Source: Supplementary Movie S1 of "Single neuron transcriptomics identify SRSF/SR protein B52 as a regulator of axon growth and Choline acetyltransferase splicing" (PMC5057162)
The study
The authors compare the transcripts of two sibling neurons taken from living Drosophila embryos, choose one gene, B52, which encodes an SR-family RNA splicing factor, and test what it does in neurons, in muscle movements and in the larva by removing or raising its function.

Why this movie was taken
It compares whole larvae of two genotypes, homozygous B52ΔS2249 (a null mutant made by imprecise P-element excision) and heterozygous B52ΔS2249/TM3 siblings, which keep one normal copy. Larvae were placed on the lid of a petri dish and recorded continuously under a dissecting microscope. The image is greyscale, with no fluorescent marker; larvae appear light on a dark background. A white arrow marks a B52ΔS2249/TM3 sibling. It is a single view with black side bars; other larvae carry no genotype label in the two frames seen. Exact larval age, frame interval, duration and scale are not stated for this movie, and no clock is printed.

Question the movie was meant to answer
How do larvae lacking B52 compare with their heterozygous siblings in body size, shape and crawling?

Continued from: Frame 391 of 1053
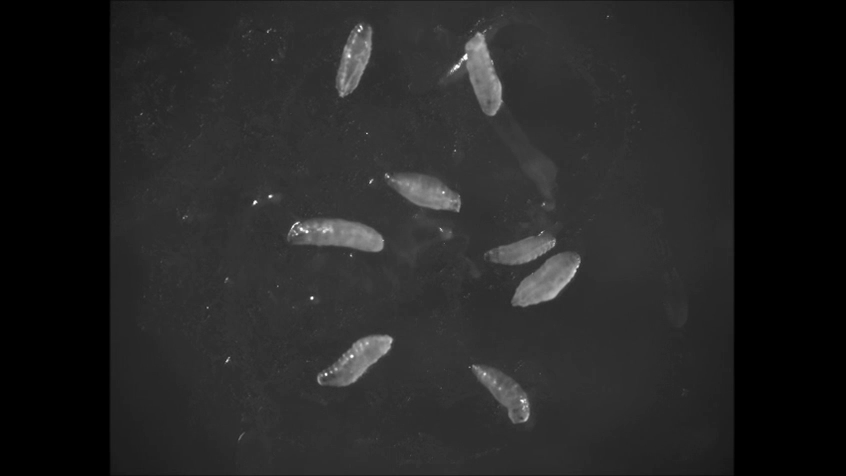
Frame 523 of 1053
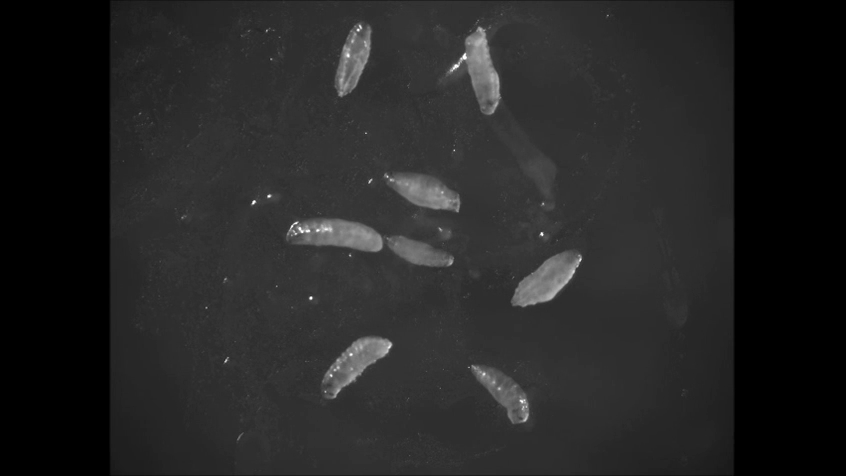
The small larva that has been creeping leaves its neighbour and crawls across the group, covering about 1.4 of its own body lengths in a smooth arc that turns it by roughly 30°, its tapered, dark-tipped end leading. It moves in about eight repeated steps, its tail pausing and then drawing up, each carrying it about a sixth of its length. Its larger sibling's strides covered a similar fraction of its body but came about twice as often, so this larva's slowness lies mainly in a slower wave rhythm and a shorter body. Repeated forward waves with a slight left-right bias probably drive it. If it is a B52 null, its circuit and muscles can still produce coordinated crawling.

The larva beside the bright debris pushes its knob out, then pulls it in while its far end shifts outward: another step of about 7% of its length, partly lost as the body slips back. The larva below the group swings its dark-spotted end sideways, then holds the bend with its other end planted, as in a weak head cast. The neighbour left behind rocks in place by about 5% of its length.

Four stay still, so any locomotor defect varies widely between animals, and genotype remains inferred.

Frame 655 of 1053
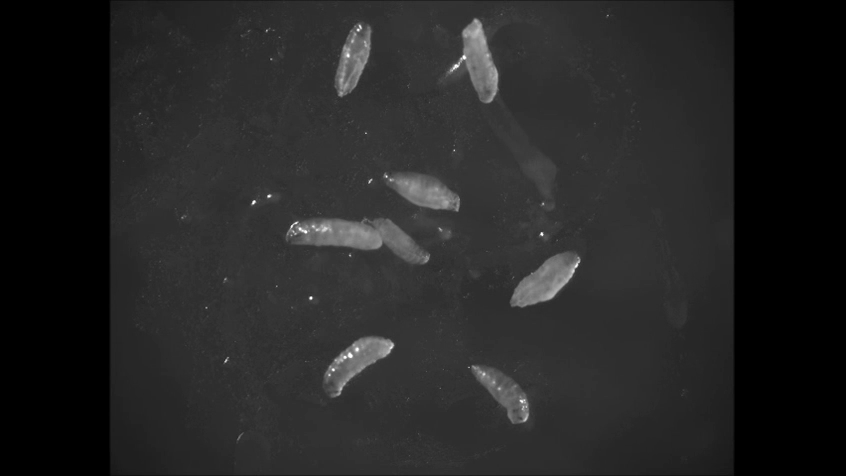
The creeping small larva meets its motionless neighbour and redirects along it. Its dark-tipped head, with a forked tip that is probably its mouth hooks, bends around the neighbour's end and its trunk follows, turning about 15–20°. Its tail advances by only about a third of a body length, mostly early, so contact probably slows it through obstruction or touch-driven steering. The neighbour shows no visible withdrawal. Larvae commonly react to touch, so it may be weak, unresponsive or dead.

The larva beside the bright debris takes two more steps and ends about a tenth of its length farther from its dark-spotted knob. Each time the knob draws in as the far end shifts outward; the knob then re-extends and the body slips partly back. This repetition suggests rhythmic but weak or poorly anchored cycles of body-wall contraction, backward if the knob is the head.

One larva below the group flexes one end slightly, and the larva the creeper left earlier rocks once more by a few percent of its length, then settles. Apart from the motionless neighbour, the other three hold position. If these are B52 nulls, residual motor output persists in some but seldom produces efficient travel.

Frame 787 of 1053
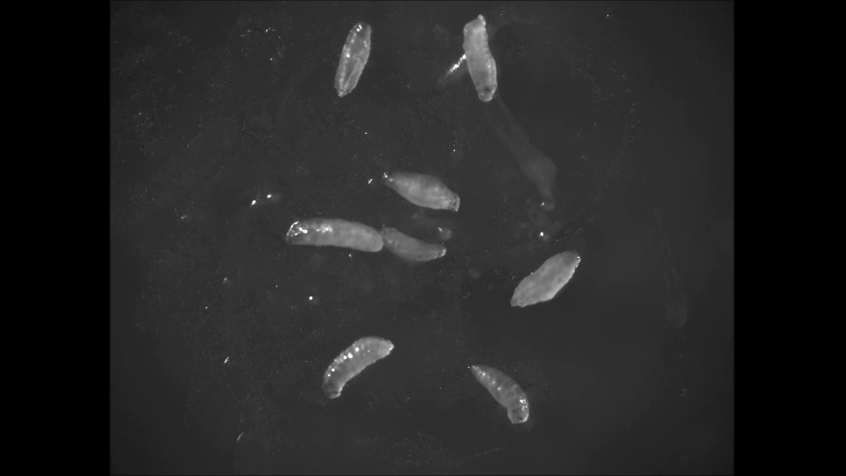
The creeping small larva abandons its route around the neighbour and backs away. Its head withdraws first from the neighbour's end, pokes back briefly, then pulls in again. Its trailing end moves out mainly in the second half, by about a quarter of a body length, while the body swings roughly 15° and curves slightly. Head first, tail later is the order expected of backward waves, though none is resolved. In larvae generally, touch to the head can trigger withdrawal and reverse crawling, so touch-sensitive neurons probably still reach its motor circuit; a spontaneous reversal remains possible. My earlier reading of a redirection along the neighbour was therefore only a temporary probe.

The larva beside the bright debris again extends, retracts and re-extends its dark-spotted knob, while its opposite end narrows and shifts outward by about 5% of its length. Repeated cycles with so little travel suggest weak or poorly anchored contractions.

The other six, including the touched neighbour, show no clear movement. If these are B52 nulls, forward and backward motor output persist in at least one, but movement remains sparse.

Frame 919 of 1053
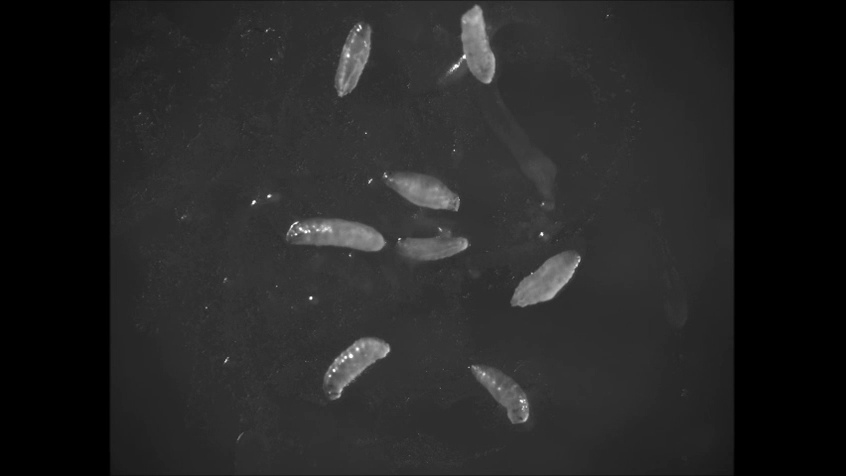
The creeping small larva continues its retreat and comes clear of the motionless neighbour. Its trailing end moves outward first, by about 0.3 of a body length overall, mostly in the second half. Its head then follows, opening a clear gap, while the body straightens and swings roughly 20°. Head and tail both moving tailward confirms reverse travel, probably by backward waves with left-right bias, although this interval does not repeat the head-first order.

The larva beside the bright debris makes two more steps away from its dark-spotted knob. In each, the knob draws in as the opposite end shifts outward; it re-extends between them and stays rounded after the second. The far end keeps its gain, so these contractions yield about a tenth of a body length of travel, backward if the knob is the head.

One curved larva below draws in an end slightly; the other five, including the neighbour, show no clear movement. If these are B52 nulls, reverse movement persists in one, perhaps two, but it remains slow and uncommon.

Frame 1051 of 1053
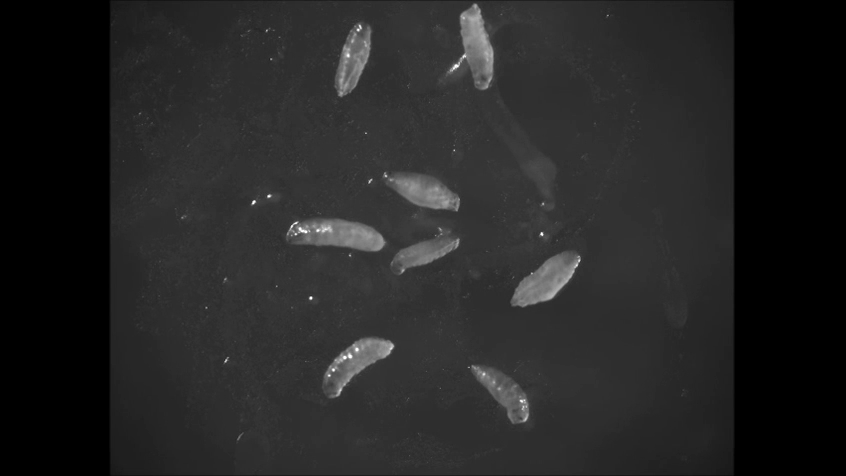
The creeping small larva switches from retreat to forward crawling. It first backs another 0.15 or so of a body length. It then swings its head aside and advances by about 0.3 of a body length, on a line turned about 10°, toward one side of the motionless neighbour. Its dark-spotted head knob appears, draws in and reappears. Backward waves have probably given way to forward ones. Larvae touched gently on the head typically withdraw, sometimes reverse, sweep the head and then set off on a new line [PMC3514245], and this animal has now gone through that whole sequence.

The larva beside the bright debris extends its knob, draws it in and re-extends it, ending nearly 10% longer with little net travel. The curved larva below pushes out an end slightly; five show no clear movement.

If these are B52 nulls, they remain small and mostly inactive, yet one can reverse, reorient and advance. Reduced output or strength therefore fits better than a missing crawling circuit, but neural, muscular and metabolic causes remain unseparated.

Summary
A *Drosophila* larva crawls when motor neurons in its nerve cord drive waves of body-wall contraction against its fluid-filled cavity; one-sided contraction bends and steers it. No individual wave was resolved here. The arrowed heterozygote left the lid's rim in tail-then-head steps (frames 7–22), crawled with head casts (22–94), turned about 55° (94–160), aligned its trunk with the new heading (160–184) and paused (184–193). It then turned sharply, returned to the rim (193–325) and climbed onto it before leaving view (325–367).

Eight small larvae, probably B52 nulls, came into view by frame 88. One was creeping from its first full view (about frame 51), crossed the group (391–523), met a motionless neighbour (523–655), backed away (655 to about 975) and advanced again (by 1051). The larva beside the bright debris made seven small steps away from its dark-spotted knob (391–1051), about one every 85 frames, gaining only about a third of its length. Two flexed in place; four showed no clear movement. The circuit and muscles therefore work to some degree in several animals, but rarely produce efficient travel.

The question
Partly answered. Frames 88–325 show both groups together: most small larvae are roughly 40–50% as long as the heterozygote, and all are stubbier, yet segmented and tapered (frames 367–391). This matches the movie's own legend, which calls homozygous mutants smaller and contracted. The heterozygote crawled and turned readily. Only one small larva crossed ground, covering about a fifth of its sibling's distance but half as far in body lengths (193–325). In its best run (391–523) its steps were about as long for its body as its sibling's strides (193–257), roughly a sixth of a length, but came about half as often. Small size and a slower rhythm therefore both contribute. Most of the others stayed put through frame 1051.

If the unlabelled larvae are nulls, losing B52 severely reduces growth and usually locomotion, without abolishing crawling. Larvae homozygous for the parent insertion B52s2249 die as first or second instars [PMC1803029], so small size may partly reflect developmental arrest. One arrowed control, inferred genotypes and no stated age prevent a firm comparison or identification of the failing tissue.

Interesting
1. Individuals differ widely: one small larva travels from frame 51 onward while four show no clear movement. Maternal B52 might persist unequally, or some animals may be moribund. The variation is clear; its cause is a guess. Genotype and track each larva, measure its B52 protein, then test survival and touch responses.

2. The creeping larva reverses, swings its head and advances after meeting its neighbour (frames 655–1051). Normal larvae show this sequence after gentle head touch [PMC3514245], and young larvae seldom back up unprompted [PMC3616270], so touch sensing and switching between backward and forward programmes probably survive. I am confident of the reversal, less so of touch as the trigger. Compare gentle head touch with no touch in nulls, and image motor-neuron calcium.

3. The larva beside the bright debris steps rhythmically, each time shifting 7–9% of its length and usually slipping partly back as its knob re-extends (frames 391–1051). A slow rhythm generator may be working while contractions are weak or lack grip. The stepping is clear; the mechanism, and whether the knob is the head, are uncertain. Image muscle calcium, record from neuromuscular junctions, vary the substrate, and restore B52 separately in neurons or muscle.

